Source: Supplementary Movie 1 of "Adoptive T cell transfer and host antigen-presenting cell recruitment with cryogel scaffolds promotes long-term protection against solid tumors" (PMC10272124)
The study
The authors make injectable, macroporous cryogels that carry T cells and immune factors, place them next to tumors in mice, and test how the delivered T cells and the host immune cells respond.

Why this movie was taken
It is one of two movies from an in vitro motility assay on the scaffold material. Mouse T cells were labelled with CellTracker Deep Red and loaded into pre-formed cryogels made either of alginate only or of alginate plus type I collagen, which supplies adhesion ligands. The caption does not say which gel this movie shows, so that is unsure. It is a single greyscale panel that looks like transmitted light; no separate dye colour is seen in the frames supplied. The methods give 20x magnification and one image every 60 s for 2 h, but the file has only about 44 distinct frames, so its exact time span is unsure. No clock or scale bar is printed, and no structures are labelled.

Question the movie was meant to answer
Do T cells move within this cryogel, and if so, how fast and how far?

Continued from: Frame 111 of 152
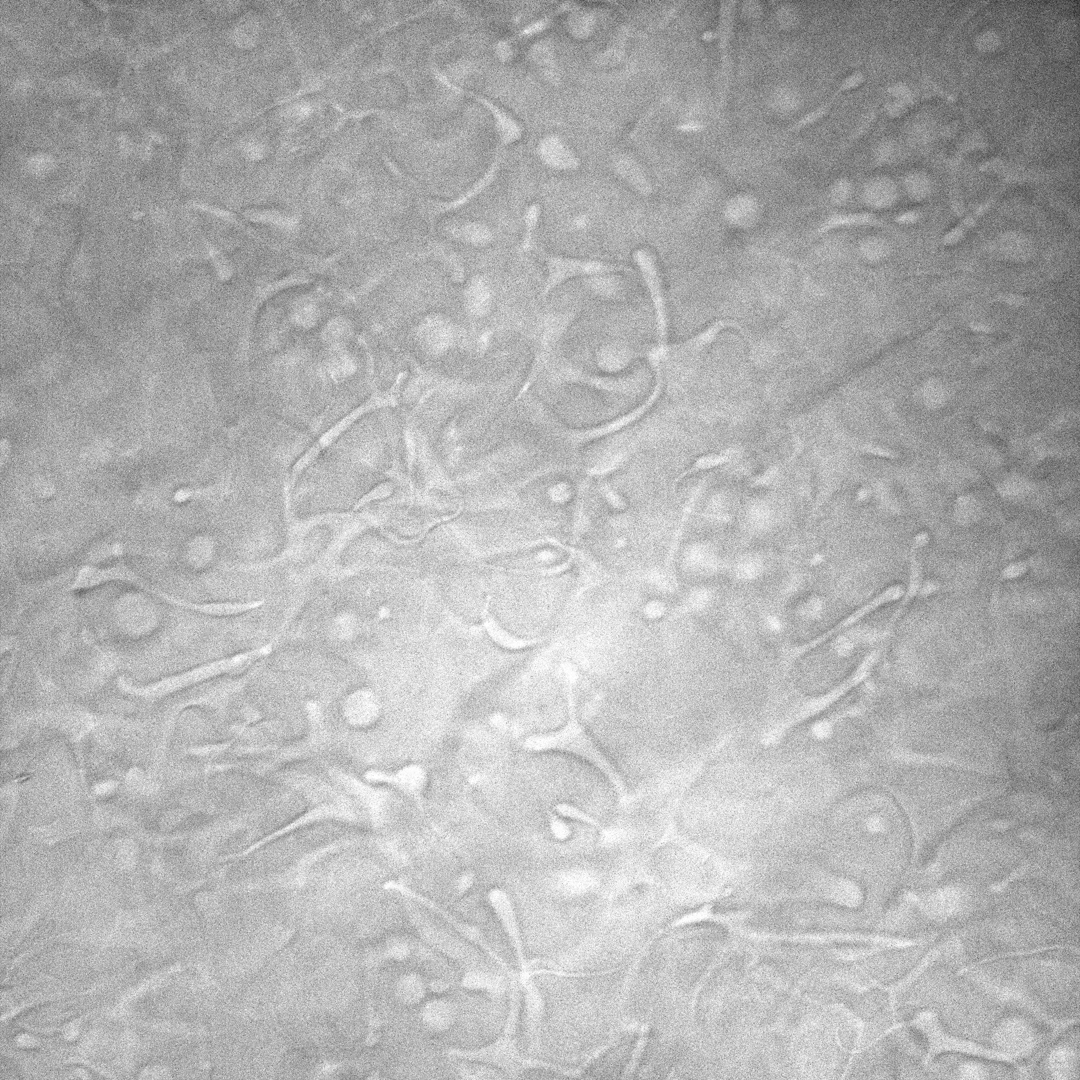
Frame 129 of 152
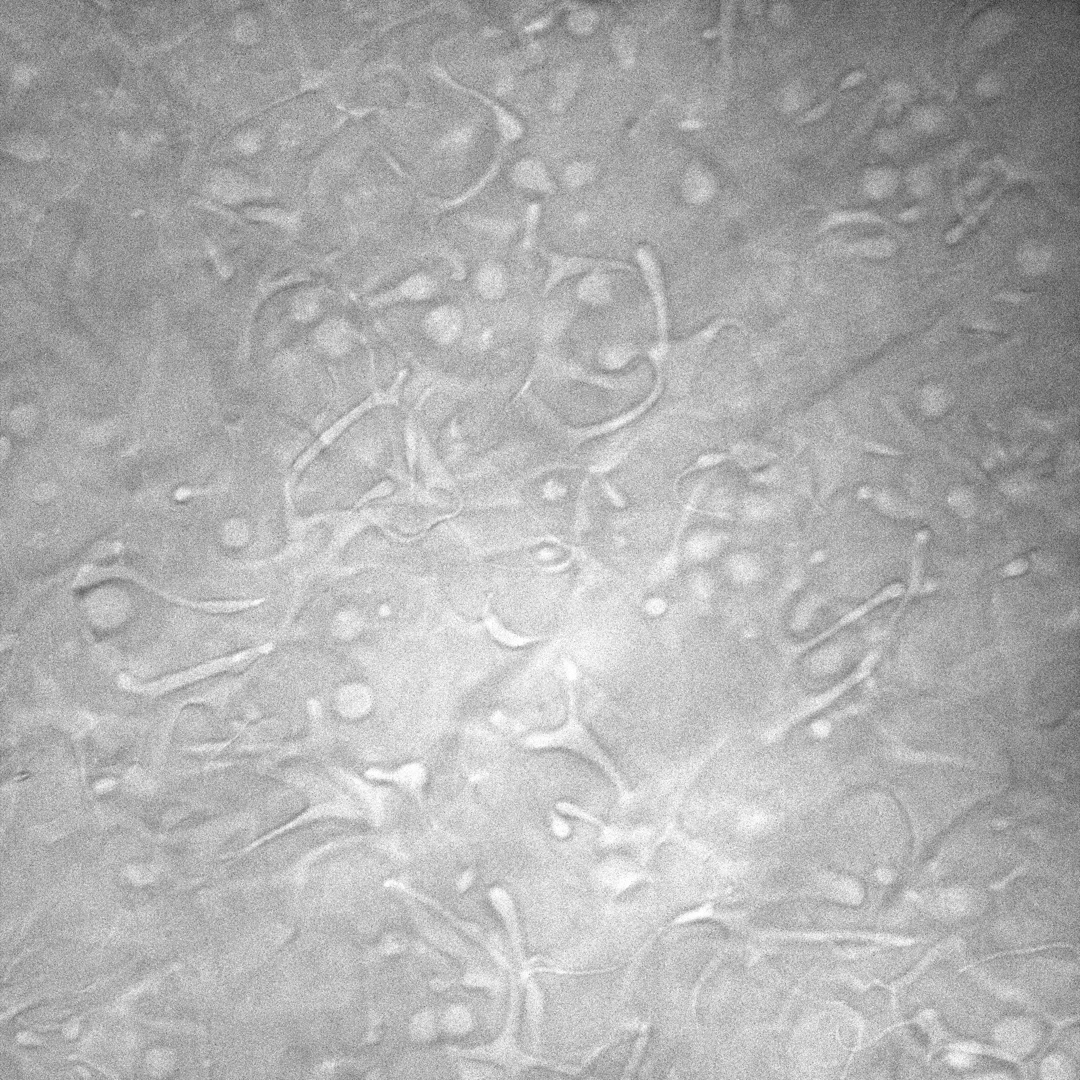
A second long-resting T cell switches to crawling, which supports roundness as a state more than a fixed cell type. The scaffold is almost still. In the open space right of the cell above the curved wall, the round cell that had stayed put holds position at first, then elongates, travels about one and a half diameters toward that cell and rounds up again. Its actin probably broke symmetry, built a front and lost it.

The cell above the curved wall itself moves about one diameter to the short post below, switching between elongated, round and pear shapes. An elongated cell, probably the fast one from before, runs on about one and a half diameters, then bends back and slows beside it. The two lie close together at the end, though nothing here shows whether they bind. The walled pair's upper member cycles through elongated, angular and teardrop forms beside its strut with little travel, so protrusion without net displacement continues.

Between the pair and the trio, a newly visible round cell becomes a teardrop. Its narrow end points toward the trio, perhaps a rear held by the wall. Only two of the trio remain clear, so the third overlaps or left focus. The isolated cell above the club-shaped polymer barely moves, again arguing against general flow.

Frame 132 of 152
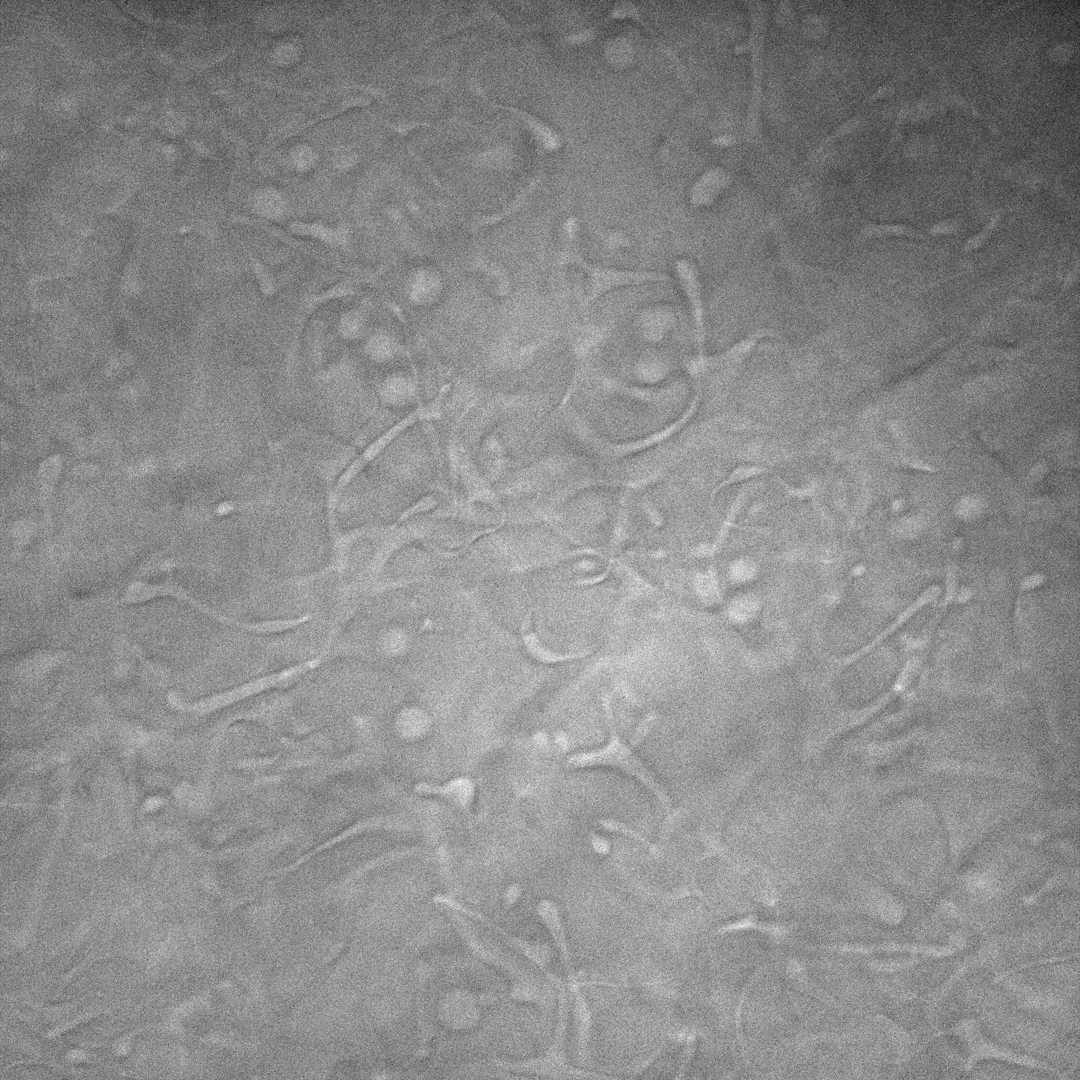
The T cells did not make this change: the sequence returns to its starting image and begins again. In one step the walls shift by more than a cell diameter, brightness drops, and every cell resumes the arrangement I first described. The walled pair is round and stacked again, the trio has three members, and the cluster right of centre is a tight group of three. The cell that came into view beside the left branched wall is gone. Crawling would not reset separate pores together, so no speed should be read from this step.

Treated as a start-versus-late comparison, the two images show how mixed net travel was. The cell above the curved wall had ended about four diameters from where it started. Relative to their wall, the pair's lower member hardly changed place, while the upper one ended about one diameter away. The isolated cell moved only about a third of a diameter relative to the polymer beside it. The upper-right pore, which now shows one faint body at most, had held several clear cells, consistent with recruitment into view.

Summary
The cryogel is a sponge of thin polymer walls around cell-wide pores. T cells move through it in bursts, crawling along or between walls and then rounding up to pause. Deformation and broad-front, narrow-rear shapes fit amoeboid, actin- and myosin-driven crawling, though neither protein is visible here.

Most recognisable cells were round in frame 1. By frame 20 a minority crawled while the scaffold slid sideways; the slide stopped near frame 32, partly reversed, and was over by about frame 50 apart from one small step at frame 74. The cell above the curved wall cycled between round and polarised, and ended about four diameters from its start by frame 129. Its path was nearly three times longer than that, so it was winding with a net bias. A resting cell above the trio set off around frames 38 to 44, crossed into the next gap by frame 62 and was back by frame 80. The trio largely held its place until one member was lost from view near frame 120. Cells built up in the upper-right pore by frame 74 and stayed. One walled-pair member left its neighbour by frame 111, and another resting cell began crawling by frame 129. Frame 132 replays the first image.

There are 43 distinct images. Taken 60 s apart they span about 42 minutes; if they span the assay, about 2 hours.

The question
Partly answered. Some T cells clearly move within this cryogel: frames 1 to 129 show the cell above the curved wall travelling relative to fixed polymer, and frames 92 to 111 show one member of the walled pair leaving while the other stays. The farthest net travel I could follow was about four diameters. The fastest steps were just under two diameters between successive images, by the cell above the trio (frames 56 to 59) and an elongated cell probably followed correctly (frames 105 to 114). Assuming an 8 µm diameter, such bursts are roughly 14 µm/min at 60 s per image, or 5 µm/min if the images span 2 hours. The cell above the curved wall averaged only about a quarter of a diameter per image, roughly 1 to 2 µm/min. T cells in lymph nodes average more than 10 µm/min (PMC4865483), so only the bursts approach that. Others barely moved. Without a scale, a clock or tracking in depth, population mean speed, range and motile fraction remain open, and so does collagen's role.

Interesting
The upper-right pore gained cells, from one faint body in frame 1 to five or six in frame 74, and about five remained in frame 111 although individual cells came and went. Close walls might slow cells by offering more grip, or cells might attract one another. I am fairly sure of the change in view and unsure of the cause; walls there sharpened somewhat before frame 47 but not during the main gain, so focus explains little of it. Three-dimensional tracking with stained walls, with and without chemokine-receptor blockade, would test this.

Neighbours behaved differently and resting cells started without any visible trigger, as the walled pair and the cell above the trio showed. Activation state or wall contact could set this. In other confined channels, spontaneous T cell pauses coincide with calcium signals through Orai1 (PMC5747518). I am confident of the difference, not the cause. Live calcium and actin reporters, plus integrin blockade, could separate these.

The isolated round cell above the club-shaped polymer wandered over about one diameter and roughly returned (frames 1 to 111). It may be loosely tethered; confidence is low, since drift or a dead cell could look similar. A viability dye, fixed-cell controls and myosin inhibition would help.

